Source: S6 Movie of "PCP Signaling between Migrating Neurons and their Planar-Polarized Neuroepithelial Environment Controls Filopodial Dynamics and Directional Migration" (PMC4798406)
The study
The authors ask how PCP components, including the transmembrane proteins Vangl2 and Fzd3a, act in facial branchiomotor neurons (FBMNs) and in the cells around them. They transplant cells between zebrafish embryos of different genotypes and film single neurons in the living chimeras.

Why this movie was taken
It shows an FBMN from a fzd3a mutant donor in a wild-type host, so the neuron lacks Fzd3a function but the host tissue does not. The donor carries Tg(isl1:mTFP), a membrane-localised teal fluorescent protein that outlines the neuron; the movie is a single greyscale panel. Spinning-disc confocal z-stacks (1 µm steps) of embryos at about 24-30 hours post-fertilization, one every 30 s for about 15 min; played at 4 frames per second. No clock or scale bar is visible in the frames supplied. The matching figure has anterior up and medial right; it is not stated that the movie does too.

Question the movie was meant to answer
What do the membrane protrusions of a fzd3a mutant FBMN do over time in a wild-type environment, in particular how long does each filopodium last and how long does it grow?

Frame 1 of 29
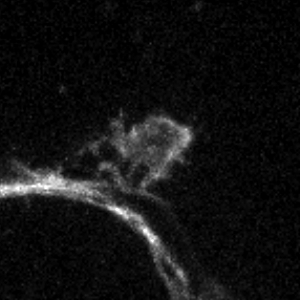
The labelled cell is a facial branchiomotor neuron that has lost Fzd3a and sits among wild-type hindbrain cells. FBMNs are born in rhombomere 4 and normally migrate posteriorly through the neuroepithelium into r6, trailing axons that leave the hindbrain laterally. As they move they extend filopodia, thin actin-based protrusions that probe neighbouring cells. In fzd3a mutants FBMNs stay in r4, and mosaic analysis found Fzd3a to act non-cell-autonomously (PMC8265374). Fzd3a, a Wnt/PCP receptor, is thought to work with Vangl2 by signalling between cells, so this chimera asks which filopodial behaviours need Fzd3a in the neuron itself, since its surroundings can still present PCP cues.

The neuron is already protrusive and unevenly so. Membrane mTFP outlines a compact soma with a darker interior, probably mostly nucleus. The side facing away from the axon bundle is mostly smooth apart from short spikes, whereas the opposite side bears a broad lobe tipped by a fine spike and a faint, branched process. A hooked process lies nearer the bundle and joins a thin fibre near the soma's tapered base. The fibre carries on past the soma as a faint strand, around the bend toward a second, dim labelled cell beside the bundle. It is therefore probably that neighbour's axon, though this neuron's own axon could run along it.

The thick bundle is probably fasciculated motor axons. If anterior is up and medial right, its bend fits the facial nerve turning laterally, placing the soma near r4. One frame cannot give filopodial lifetimes or show whether the cell is migrating.

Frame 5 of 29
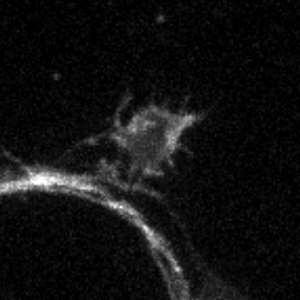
The mutant neuron remodels its protrusions within about two minutes, so losing its own Fzd3a has not stopped it from starting filopodia. The formerly smooth corner facing away from the axon bundle draws out into a point, and a fine filopodium extends beyond it. This filopodium is clear by the third frame and still present now, giving a minimum lifetime of roughly a minute. Shorter spikes appear along neighbouring edges. On the opposite side, the broad lobe thins into two processes: one slender and curved, the other long and reaching toward the bundle. Actin there is probably shifting from a branched network into parallel bundles, though mTFP reports only membrane.

The tapered base blunts and pulls back from the thin fibre, leaving at most a faint strand. This weakens the idea that the fibre is the cell's own axon, although a very thin link could persist. The soma changes shape but makes no clear net advance, so protrusion here is not yet producing migration.

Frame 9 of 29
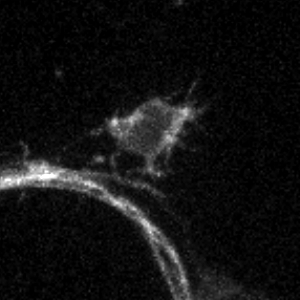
The mutant neuron keeps turning its filopodia over, with growth and collapse happening at once on different sides. On the side nearer the bend of the bundle, the slender curved process shrinks to a stub within about a minute. The long process toward the bundle thins to a faint, beaded trace, leaving a bright knob at its corner that probably holds gathered membrane. At the opposite corner, a short spike first dips, then extends over about a minute into a straight filopodium nearly half as long as the soma is wide, and holds close to that length. Probably, actin polymerisation there outpaced retrograde flow, then came into balance with it.

The base draws in around a foot that holds its place, leaving a narrow stalk, as if the foot adheres. Beside it, a thin curved process now seems to bridge soma and fibre; such contact would not by itself make the fibre this cell's axon. The bundle is active too: a long oblique filopodium from its thickened patch is lost as a small branched one sprouts there. The soma still makes no clear net advance.

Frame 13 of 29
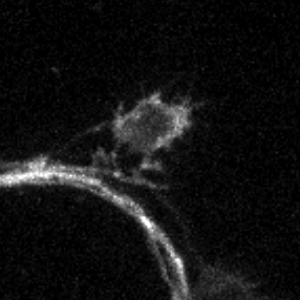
The mutant neuron now shows filopodia with very different lifetimes on one cell. The straight filopodium at the corner away from the bundle keeps nearly its full reach for about a minute while it dims, then breaks into remnants and is largely gone within the next minute, and that corner blunts into short spikes. Because it fades before it clearly shortens, it may be thinning or leaving the focal range as well as retracting. By contrast, the long process toward the bundle again reads as a continuous thread. It seems to have lasted at least four minutes, perhaps stabilised by contact near the bundle. A short spike arises from the knob at its root and persists for about a minute as the knob disperses, perhaps supplying membrane.

Beneath the soma, the isolated spot and curved process join into a small lacy network by the fibre. The foot holds its place while its stalk thins almost to a break, consistent with adhesion under tension. The soma rounds up without clear net advance.

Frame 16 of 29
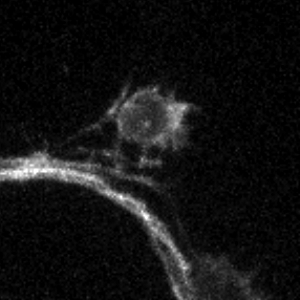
The mutant neuron is now rounding up while keeping its long-lived protrusions, so its cell body and filopodia are behaving partly independently. Over about a minute and a half, the soma edge nearest the bundle draws back, leaving the shared root of the two processes standing off a nearly circular body. Cortical actomyosin tension could do this if the root is held by adhesion, though a shift in focal level may add to the rounded look.

The short spike at that root forks briefly, then straightens and roughly doubles in length, mostly in the last 30 seconds; it has lasted about two and a half minutes. The process toward the bundle thickens near the soma and then thins again, but persists at about five and a half minutes. On the opposite side, membrane regathers into a pointed lobe with a faint fine tip, so that corner can restart protrusion after collapse.

The foot still holds its place, while the lacy network loosens into separate strands.

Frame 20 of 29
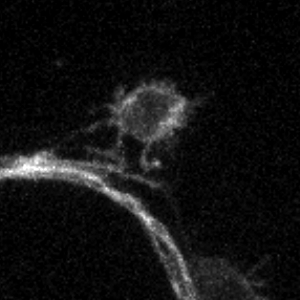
The mutant neuron swaps one long filopodium for many short ones, so it still starts protrusions but does not keep them all. The spike that had just doubled in length at the shared root is gone as a long process within a minute, after roughly three minutes in all; one time point in the file is an exact repeat, so spans crossing it are uncertain by about 30 seconds. Short spikes replace it along the edge facing away from the bundle, and a slender hooked process appears at the root, then shrinks within about 30 seconds. Freed actin and membrane may be feeding these new sites.

The process toward the bundle breaks up visually, then reads as a faint thread again, now meeting the soma's flank below the old root; if it is the same one, it has lasted about seven and a half minutes. On the opposite side, the pointed lobe flattens, leaving faint filopodia at its corner.

The foot stays put while its stalk becomes a continuous curved hook, so the near-break did not sever it. The soma lifts further from the foot and the bundle, by about a fifth of its width since the start. If anterior is up, this is not posterior migration. A clearer strand now joins soma and fibre, so the cell contacts the fibre, but the fibre's run toward the neighbouring neuron leaves its ownership open.

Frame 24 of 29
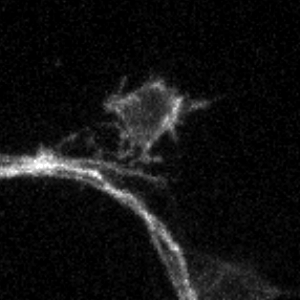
The mutant neuron stops rounding up and takes an angular, tapered shape as its base spreads back toward the foot. The foot holds its place while membrane fills in around its stalk and the neighbouring strand, so the cell is probably flowing or being pulled along existing adhesions. The top of the soma barely moves, so this is a shape change more than migration.

The process toward the bundle first branches, then straightens. About a minute and a half ago its middle sends a side branch down to the strands beneath, and the two close a ring against the soma's flank that lasts at least 30 seconds. The ring has opened 30 seconds before this frame, when the thread runs straight and continuous. By now its outer part is brighter and its inner part has faded to a faint arc that still reaches the flank, so it has thinned rather than broken. If it is one process, it has lasted about nine minutes.

Elsewhere, the neuron starts again. At the corner farthest from the thread, a faint filopodium has persisted for about two minutes and lengthens mainly in the last one, with a thicker base and a fine tip. A spike near the thread's old root also persists for about a minute and a half, while that corner gathers into a pointed lobe. The strand that seemed to join soma and fibre merges into the spreading base.

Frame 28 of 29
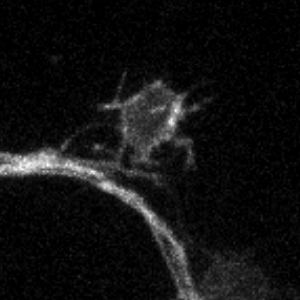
The mutant neuron grows new processes on several sides at once while its soma settles back toward the foot by a little under a tenth of its width, undoing part of its earlier lift. On the flank opposite the thread, near the base, a short spike elongates within 30 seconds, broadens, then bends into a hook that lasts to the end of this interval. Its fast extension and later bending suggest a push by actin polymerisation followed by buckling or a sideways pull. The pointed lobe resolves into two filopodia: the older upright spike, which lengthens late, and a curved process that becomes shorter and thicker. At the far corner, the existing filopodium has lasted about four minutes and now shortens, while a faint new one extends beside it.

The thread toward the bundle stays traceable to the soma's flank and bows into a smooth arc, as if it carries little tension; if it is the same process, it has lasted about eleven minutes. The foot fades into a blunter base, and a straight strand joins soma to fibre for at least 30 seconds, showing contact there without settling whose axon the fibre is. A bright streak appears over the soma for the last two frames. It could be internal membrane, a surface fold or a filopodium seen from above.

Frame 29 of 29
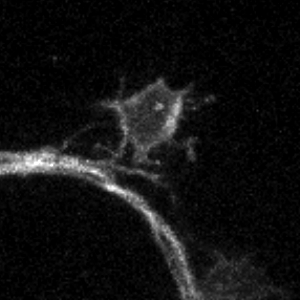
The mutant neuron withdraws or thins several filopodia within the final 30 seconds, showing how briefly growth is held. The upright spike, which had only just lengthened, shortens and fades, and its neighbour tapers from a blunt process to a fine point. The hooked process loses most of its visible link to the soma while its outer arm remains, slightly shorter; it has probably thinned rather than severed. At the far corner, the older filopodium breaks into beads, and the newer one reads as a short, firm spike. Actin assembly has probably dropped below retrograde flow, though drift out of focus could mimic thinning.

By contrast, the faint thread toward the bundle persists, at about twelve minutes if it is one process. The strand to the fibre becomes clearer and curved, so the neuron keeps touching the fibre. The fibre still runs on toward the neighbouring neuron, so it need not be this cell's axon. Over about fourteen minutes the soma has lifted from the bundle by about a fifth of its width and roughly half returned, with no sustained travel. Without wild-type neurons for comparison, this cell cannot show whether losing Fzd3a shortens filopodial lifetimes.

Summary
Facial branchiomotor neurons migrate posteriorly through the hindbrain while filopodia, built on actin bundles, probe their neighbours. PCP signalling, which includes Fzd3a and Vangl2, is thought to influence those filopodia. This fzd3a mutant neuron stays protrusive for all of about 14 minutes among wild-type cells. By 4 minutes it has drawn out the corner away from the presumed motor-axon bundle and grown a straight filopodium there, which fades and is largely lost by 6 minutes. It rounds up by about 7.5 minutes while its processes toward the bundle persist. Many short spikes then replace one long one near 9.5 minutes. By 11.5 minutes the soma is angular again, its base spreading toward a foot that had held its place. New filopodia grow until about 13.5 minutes, and several thin or shorten in the last 30 seconds. Actin assembly competing with retrograde flow probably drives this turnover, but only membrane was labelled. Relative to the bundle, the soma lifts away by about a fifth of its width over the first 10 minutes and then comes roughly half way back, so it shifts reversibly and does not travel. A thin fibre beneath it runs on to a second, dim labelled cell and is probably that neuron's axon; strands from the filmed cell seem to touch it.

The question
Partly answered. The mutant neuron repeatedly extends and retracts filopodia on several sides. One hooked process shrank within about 30 seconds. The straight corner filopodium (frame 9) grew mainly for about 1 minute and lasted roughly 3, and the spike seen in frame 16 also lasted about 3, with most of its growth in 30 seconds. A later corner filopodium (frame 24) lengthened in steps over about 2 minutes and lasted at least 4 before beading in frame 29. The thread toward the bundle may have lasted 12 minutes. It thinned and branched without a lasting break, but its soma attachment moved from the shared root (frame 16) to the flank below (frame 20 onward), so it may be several processes. Thirty-second sampling, one exactly repeated frame (17 copies 16, about 30 seconds of uncertainty for spans across it), focus and one cell limit precision. Without matched measurements of wild-type neurons, no Fzd3a effect can be judged; the study's wild-type neuron in a wild-type host (S3 Movie) also extends and withdraws filopodia on several sides.

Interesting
1. The thread repeatedly reaches the bundle near a thickened patch that bears its own spikes (frames 9, 16, 24, 29). The neuron may be making a lasting contact with axons there. Proximity is clear, but contact is uncertain. Two-colour labelling of neuron and axons, then laser-cutting the thread and watching for recoil, would test contact and tension.

2. The foot beneath the soma holds its place while the soma lifts away, rounds and spreads back (frames 9 to 24). It may be an adhesion that guides respreading. I am fairly confident that it is stable, but less so that it is adhesive. Imaging cadherin or paxillin reporters, or ablating the stalk, would test this.

3. Membrane signal stays strong along the flank away from the bundle through most shape changes. The wild-type neuron in a wild-type host (S3 Movie) also keeps one bright flank, so this does not mark loss of Fzd3a. Either neuron may keep a stable polarity, or this flank may be folded or seen edge-on. The pattern is fairly clear, its cause is not. Full z-stack reconstruction with F-actin and Vangl2 reporters, compared between genotypes, would separate these.

